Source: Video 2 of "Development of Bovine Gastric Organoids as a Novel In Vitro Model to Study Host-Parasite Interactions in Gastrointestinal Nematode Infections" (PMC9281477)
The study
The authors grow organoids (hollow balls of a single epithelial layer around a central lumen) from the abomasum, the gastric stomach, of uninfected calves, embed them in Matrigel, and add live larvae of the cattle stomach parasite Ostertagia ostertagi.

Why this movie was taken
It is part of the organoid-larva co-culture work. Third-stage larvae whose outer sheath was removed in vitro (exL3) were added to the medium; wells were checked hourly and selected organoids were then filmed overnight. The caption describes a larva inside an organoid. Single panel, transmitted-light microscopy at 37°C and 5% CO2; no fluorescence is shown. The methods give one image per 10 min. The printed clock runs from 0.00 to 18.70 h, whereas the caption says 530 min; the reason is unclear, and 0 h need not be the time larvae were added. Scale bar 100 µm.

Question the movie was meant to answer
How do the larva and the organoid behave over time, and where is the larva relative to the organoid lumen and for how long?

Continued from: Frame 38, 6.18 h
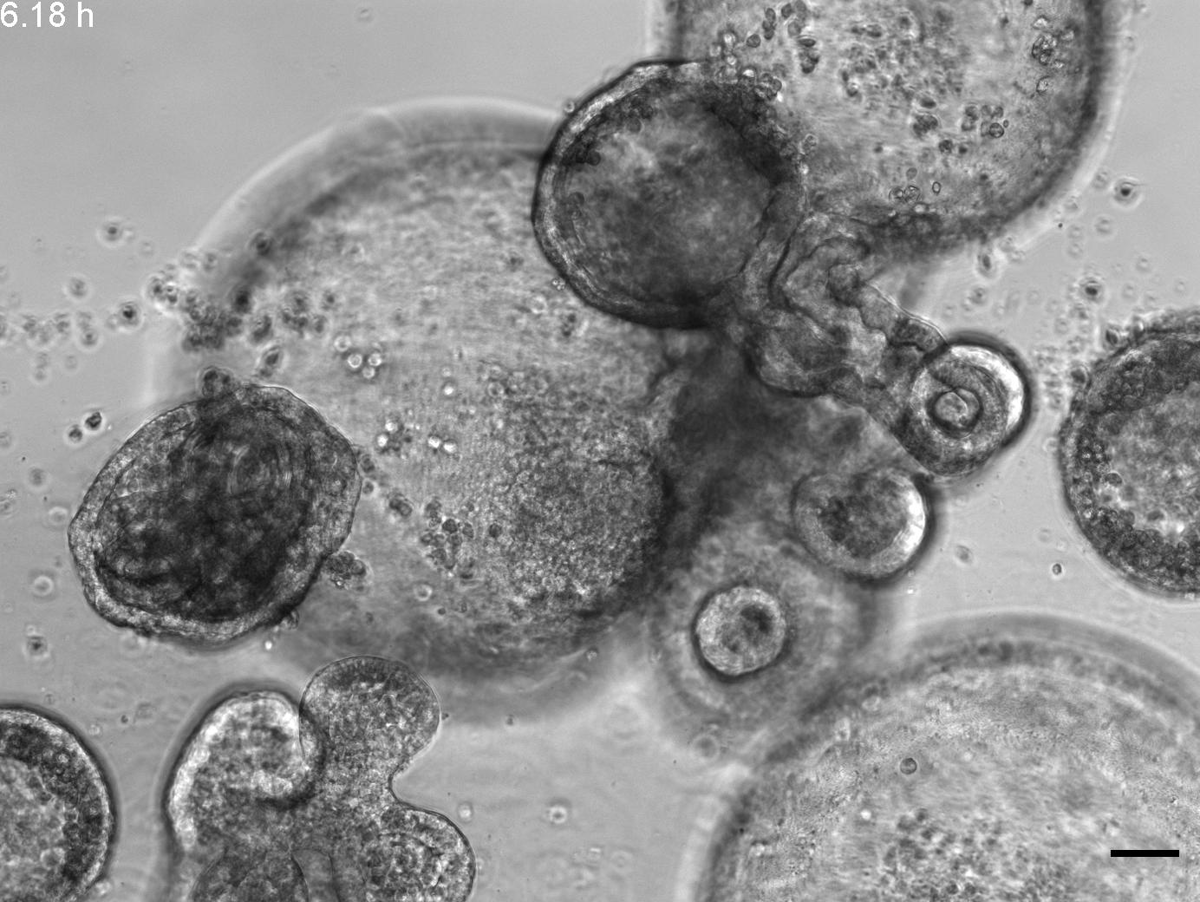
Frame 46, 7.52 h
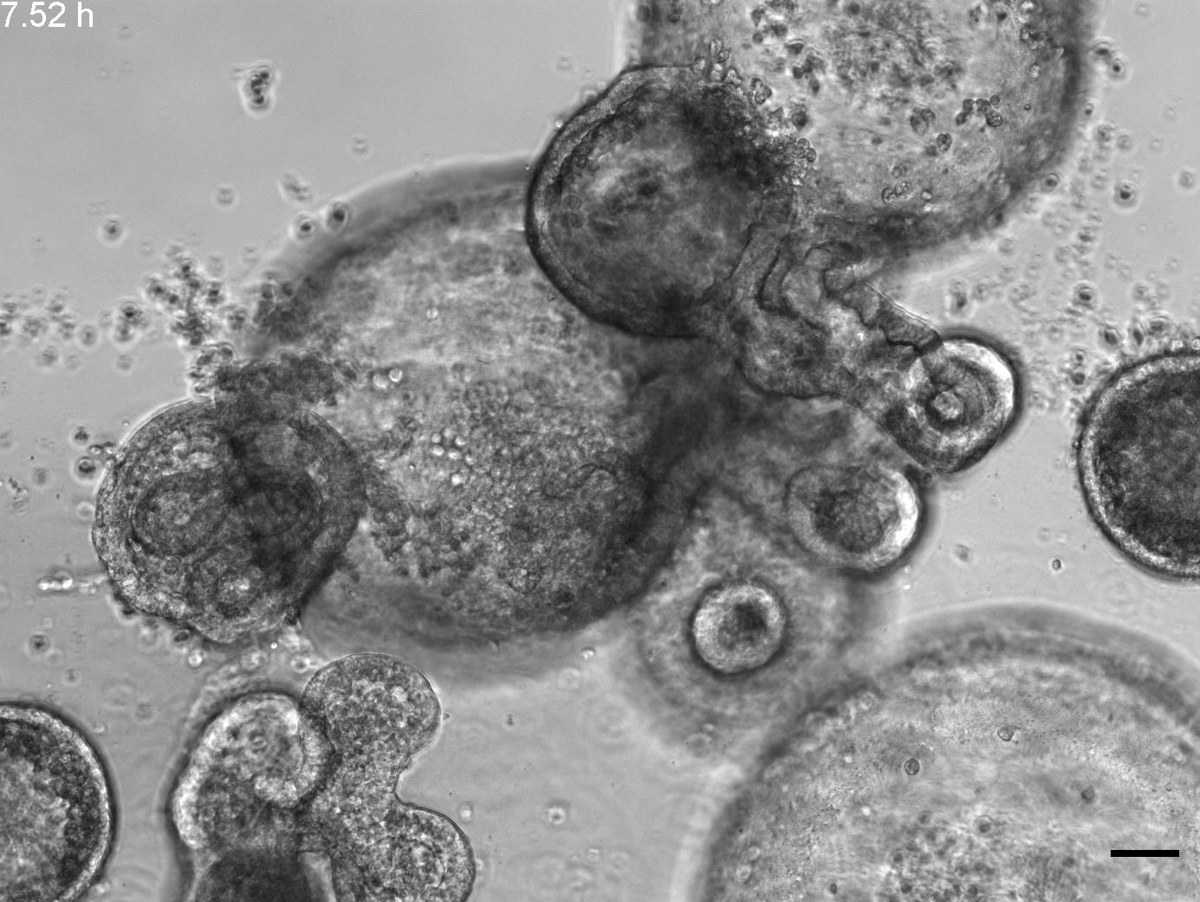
The left-hand cyst has vented again, this time expelling much of its luminal contents but not its worms. Between 6.35 and 6.68 h it lost perhaps a fifth of its volume, as rounded cells gathered at the old rupture site and along the flank facing the central cyst. A narrow string of material then projects from its outer flank by 6.85 h, and loose cells gather below it by 7.35 h, so leakage is probable at several places, though no gap is resolved. The interior became clearer, so the earlier darkness was probably partly shed cells rather than worms alone.

The worms are now easier to trace: they formed two adjoining rings, then a broad spiral, then separate loops, all within the thickened wall. The breaks are probably small or brief, passing cells and fluid without releasing larvae.

The right-hand cyst shrank over the same early interval, with scattered cells around it. The upper one drew in by about 45 µm between 6.85 and 7.18 h, and the central cyst held until 7.35 h, then lost roughly 40% of its volume within ten minutes. None shows a clear worm, so abrupt venting appears not to require one inside, though all are exposed to larvae and their products.

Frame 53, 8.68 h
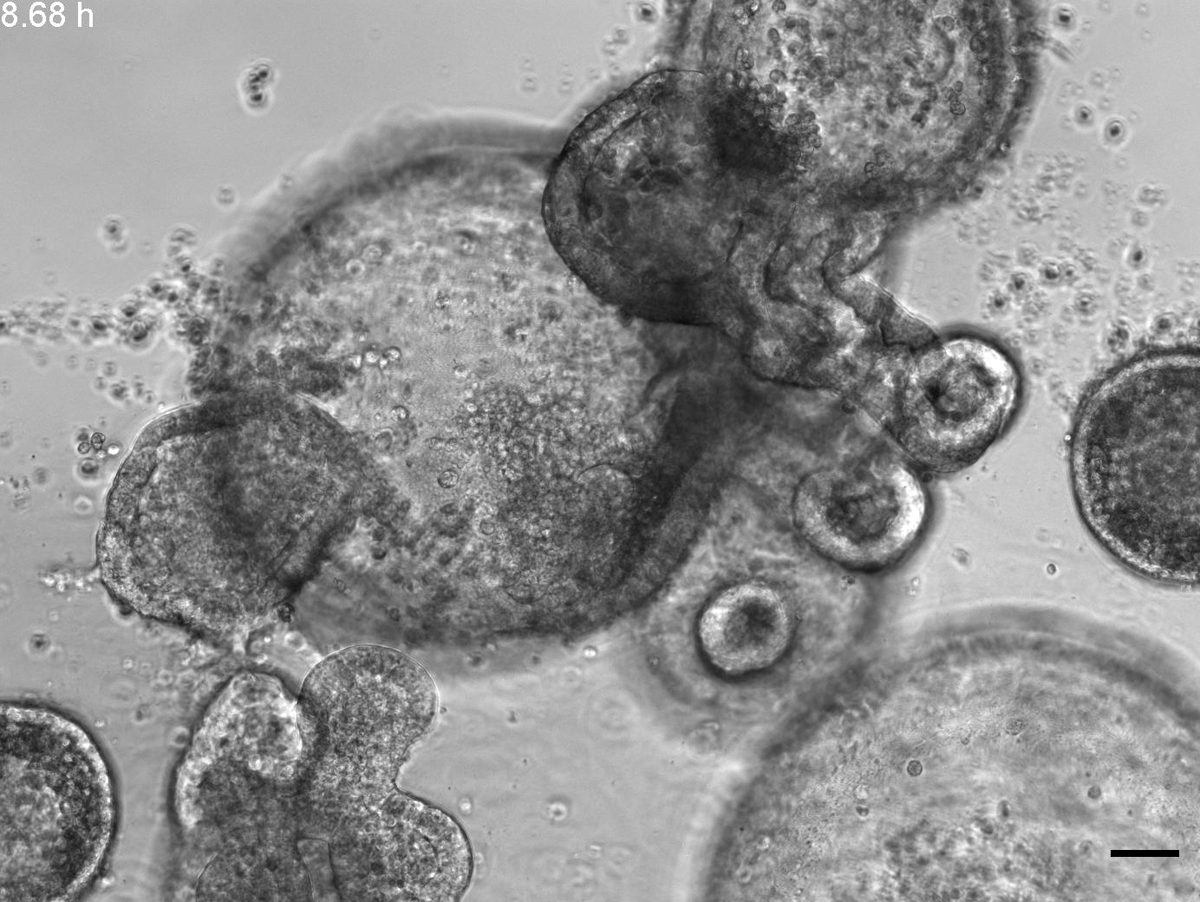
The worms have left the left-hand cyst, so the larval stay inside lasted at least 8.35 h of this recording. Until then they kept changing between rings, spirals and stacked lengths within the wall. At 8.52 h a long, smooth body ran out through the flank facing the central cyst and past that cyst's lower edge, with coils still inside. By 8.68 h neither the outside length nor any clear coil remained. Exit came through the flank where rounded cells had gathered, so that epithelium was probably already weakened, though the opening itself is unresolved and active penetration is possible. One or several worms may have left.

The emptied cyst keeps a thick, mostly continuous wall around granular contents, so exit did not collapse it.

The central cyst steadily refilled, while the upper one shrank sharply after 8.52 h and its dark neighbour lost its round outline. The escaping worm may have disturbed them, but the upper cyst has vented before without a visible worm.

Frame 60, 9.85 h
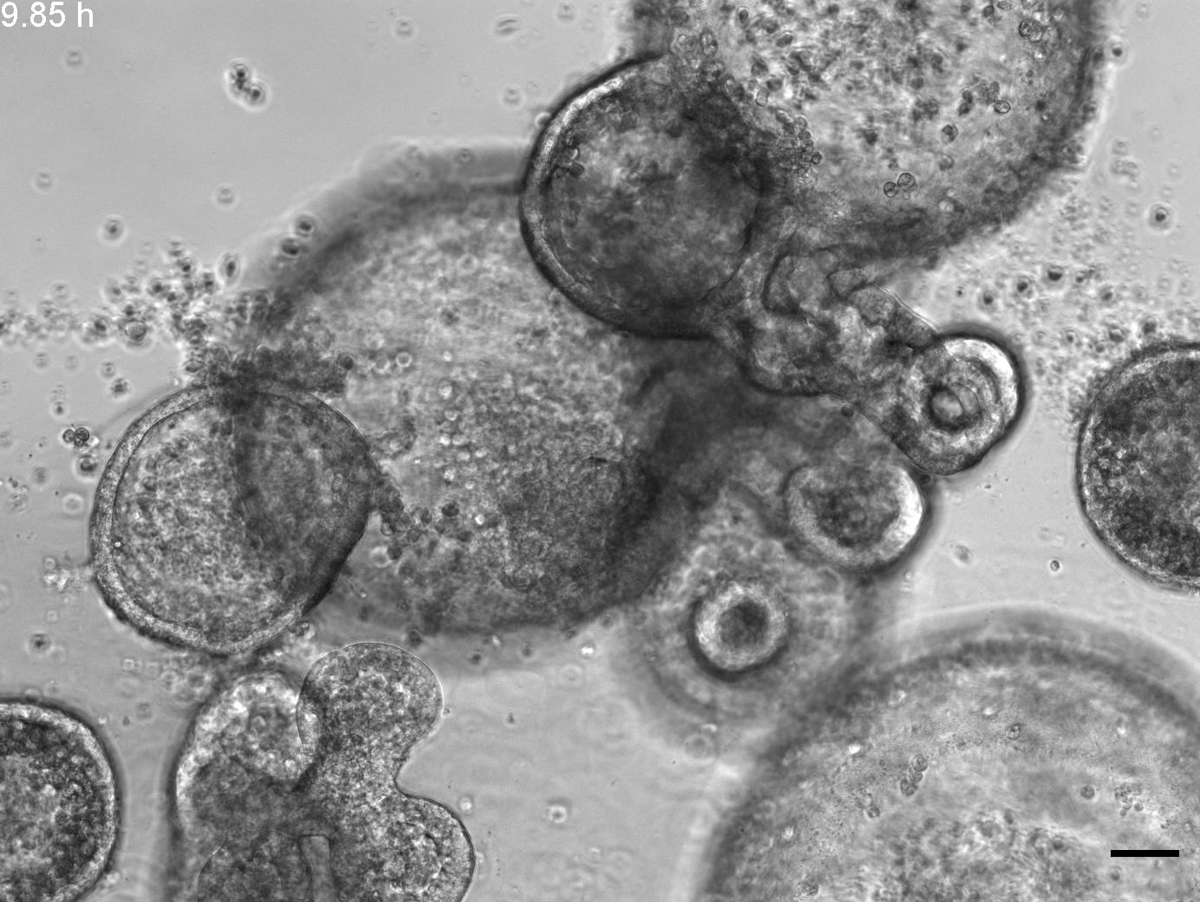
The left-hand cyst is resealing and refilling now that its worms are gone. Over about an hour its epithelium goes from a slack, angular sac to a smooth oval with an even, continuous wall, gaining roughly 40% in volume. With no visible larva to push outward, this rounding is best explained by secretion into a closed lumen, so the exit wound has probably been sealed by contraction or spreading of neighbouring cells, although the repair itself is not resolved. The epithelium thus keeps its secretory and barrier function after at least 8.35 h with worms inside, but granular contents remain in the lumen.

The upper cyst enlarges steadily, and its dark neighbour becomes round again, so their earlier loss of shape was reversible deflation rather than lasting injury. The central cyst stays full until 9.69 h, then loses roughly a third of its volume within ten minutes. No clear worm is visible in it, so venting again does not need a resident worm, though products of larvae in the well could still promote it. Where the escaped larvae went remains unknown.

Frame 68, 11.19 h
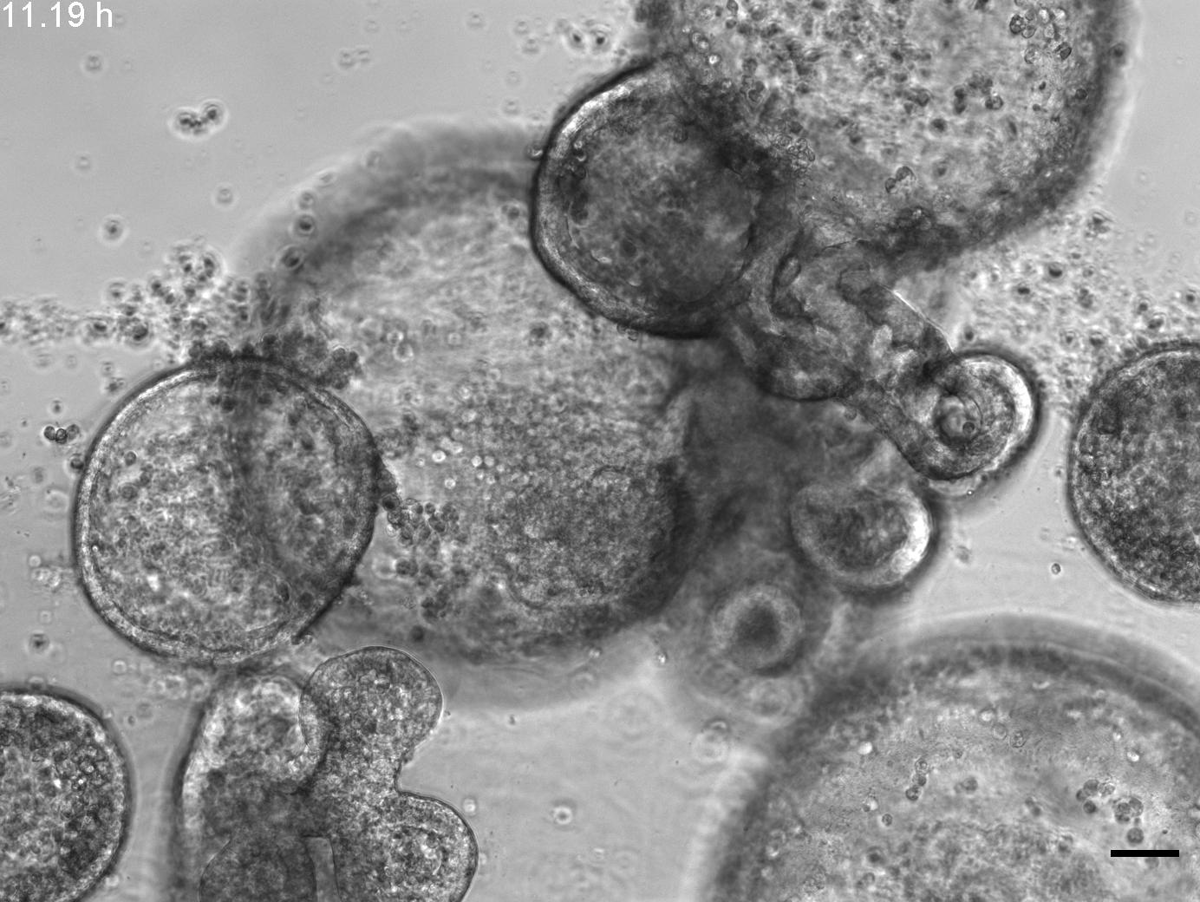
With no worm visible inside, the left-hand cyst keeps refilling and its epithelium is being stretched again. Over 80 minutes it gains perhaps 25 to 30% in volume, fairly steadily, while its wall becomes thinner, smoother and more evenly curved. That is what continued secretion into a closed lumen should do, with tall cells flattening as pressure rises. No fresh particle plume appears, and the rounded cells along its upper rim simply lie against the expanding wall. The worms' exit site therefore seems to hold under rising pressure, which supports resealing, although the repair itself is still not resolved.

The central cyst is also recovering gradually from its sudden loss. The upper cyst dips slightly between 10.35 and 10.52 h, then grows past its earlier size, probably a minor leak followed by refilling. Secretion thus continues in all three. The small thick-walled buds show no clear growth, and their blurring is partly a focus change. The escaped larvae remain unaccounted for.

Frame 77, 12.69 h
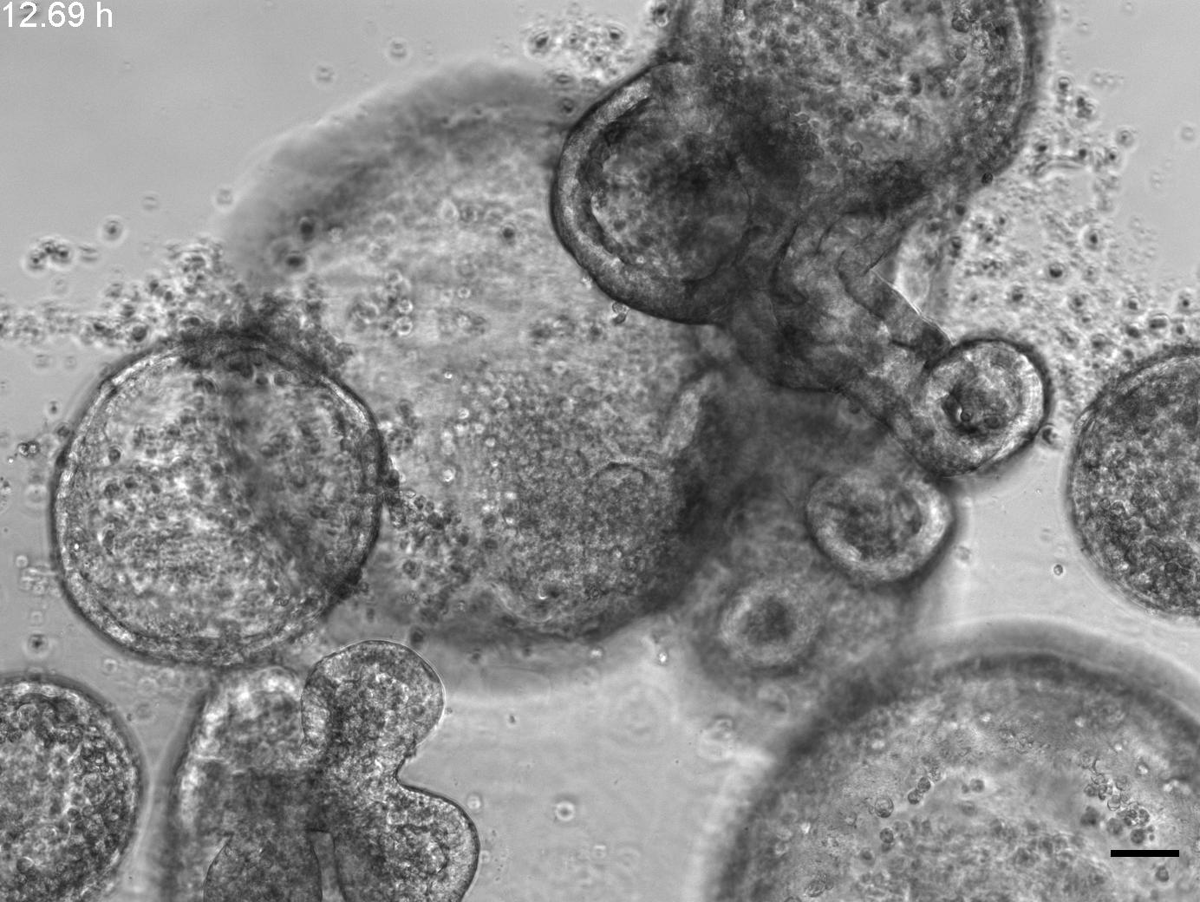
The upper cyst and its dark neighbour vent together, after more than an hour in which both stay full. Between 12.36 and 12.69 h the upper cyst's wall pulls in by roughly 130 µm, while the neighbour shrinks slightly and gains a thick wall, as expected when stretched epithelial cells recoil into a taller shape. They also lost and recovered volume together around 8.5 to 9.9 h, so their lumens may be connected, although simple mechanical attachment could couple them too. That weakens my suggestion that the escaping worm disturbed them then, since no clear worm is visible now. Cells and debris already lay beside the upper cyst, so the leak site cannot be placed.

The left-hand cyst meanwhile gains perhaps another 25% in volume, with a smooth, closed wall and no new plume. Its former exit site thus continues to hold under secretory filling. The central cyst also keeps growing, so this deflation is local.

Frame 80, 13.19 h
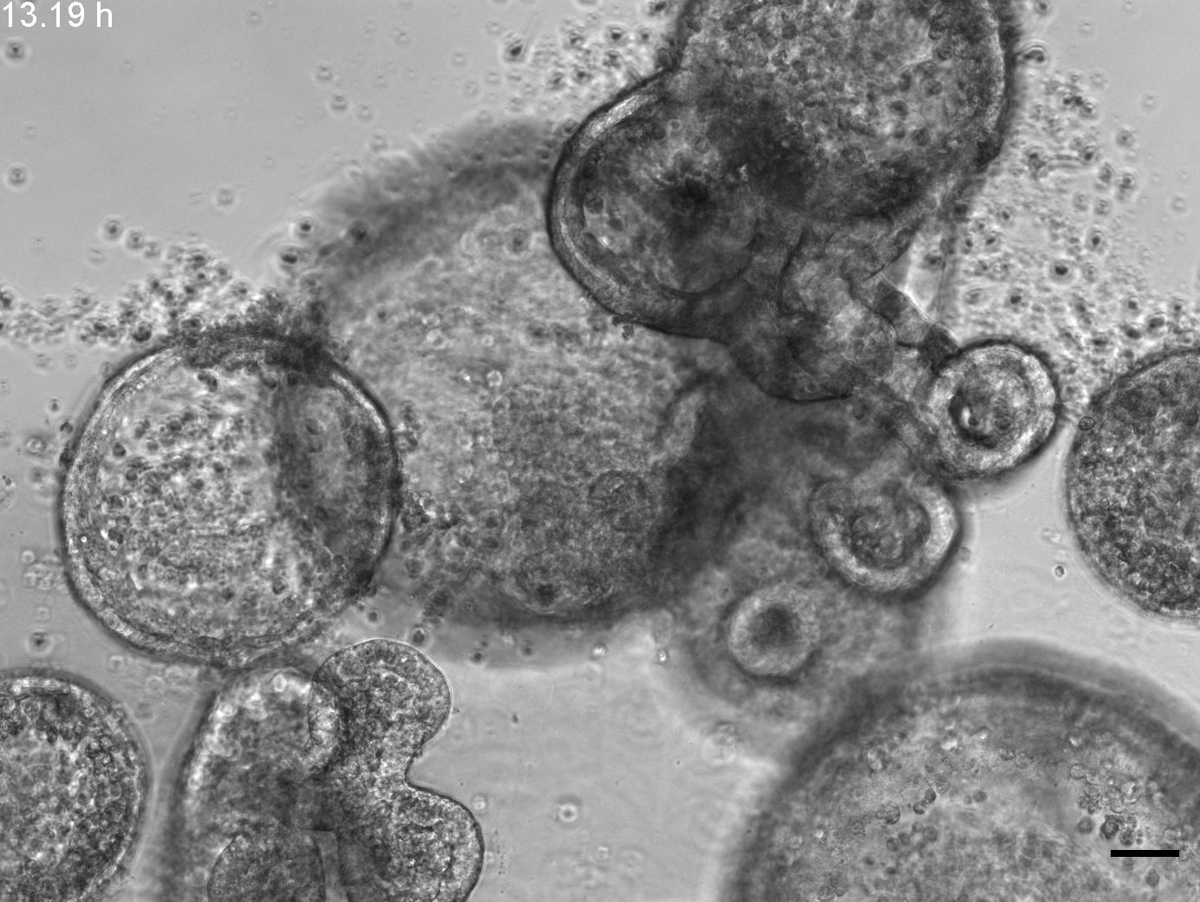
The central cyst vents again, after staying full through 12.86 h and then losing roughly a third of its volume by 13.03 h, with no refilling yet. This is its sixth abrupt loss, after those near 1.0, 3.5, 4.7, 7.5 and 9.8 h. Slow filling and sudden release every one to three hours suggest that secretion raises tension until junctions briefly give way. A few more rounded cells lie in the gel beyond its rim, perhaps expelled contents, but no opening or worm is visible.

The upper cyst shrinks further in the same ten minutes, while its dark neighbour does not. That weakens the idea that those two lumens are freely connected; coincidence or mechanical coupling may explain the timing.

The left-hand cyst keeps its volume and smooth wall, so its former exit site withstands the neighbour's collapse. The central cyst's shifting rim crosses its outline at another depth, a reminder that overlap in projection alone cannot prove a worm is luminal.

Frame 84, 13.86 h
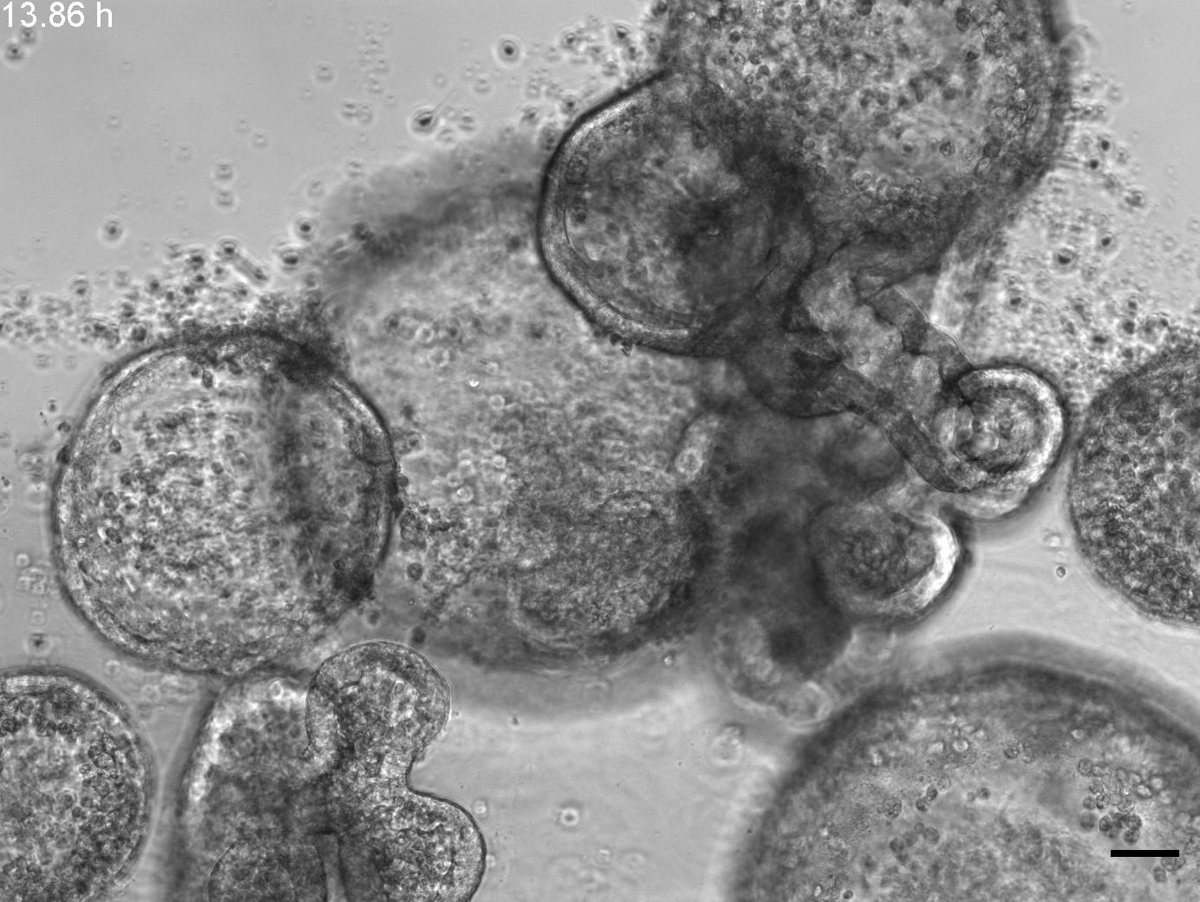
The cyst that carries the small thick-walled buds loses volume while the upper cyst refills. Its faint outline around the lowest bud holds until 13.53 h, then contracts by 13.86 h, and the tissue there bunches into a dark mass as the bud's ring distorts. This fits another local venting with slack epithelium folding in, although it lies largely out of focus and neither a leak nor a worm is visible. The two upper buds shift away from the upper cyst, probably pushed by its growth, pulled by the collapse, or both, so these epithelia are mechanically linked.

The upper cyst swells steadily, its far wall moving out by about 80 µm, and its dark neighbour enlarges slightly. The central cyst does not clearly regain volume, so its epithelium has either slowed its secretion or is still leaking after the last loss. The banded strands beside the right bud move with the tissue and are probably folded or stretched epithelium, not free larvae.

The left-hand cyst gains only about 4% in volume with a closed wall, so its former exit site still holds.

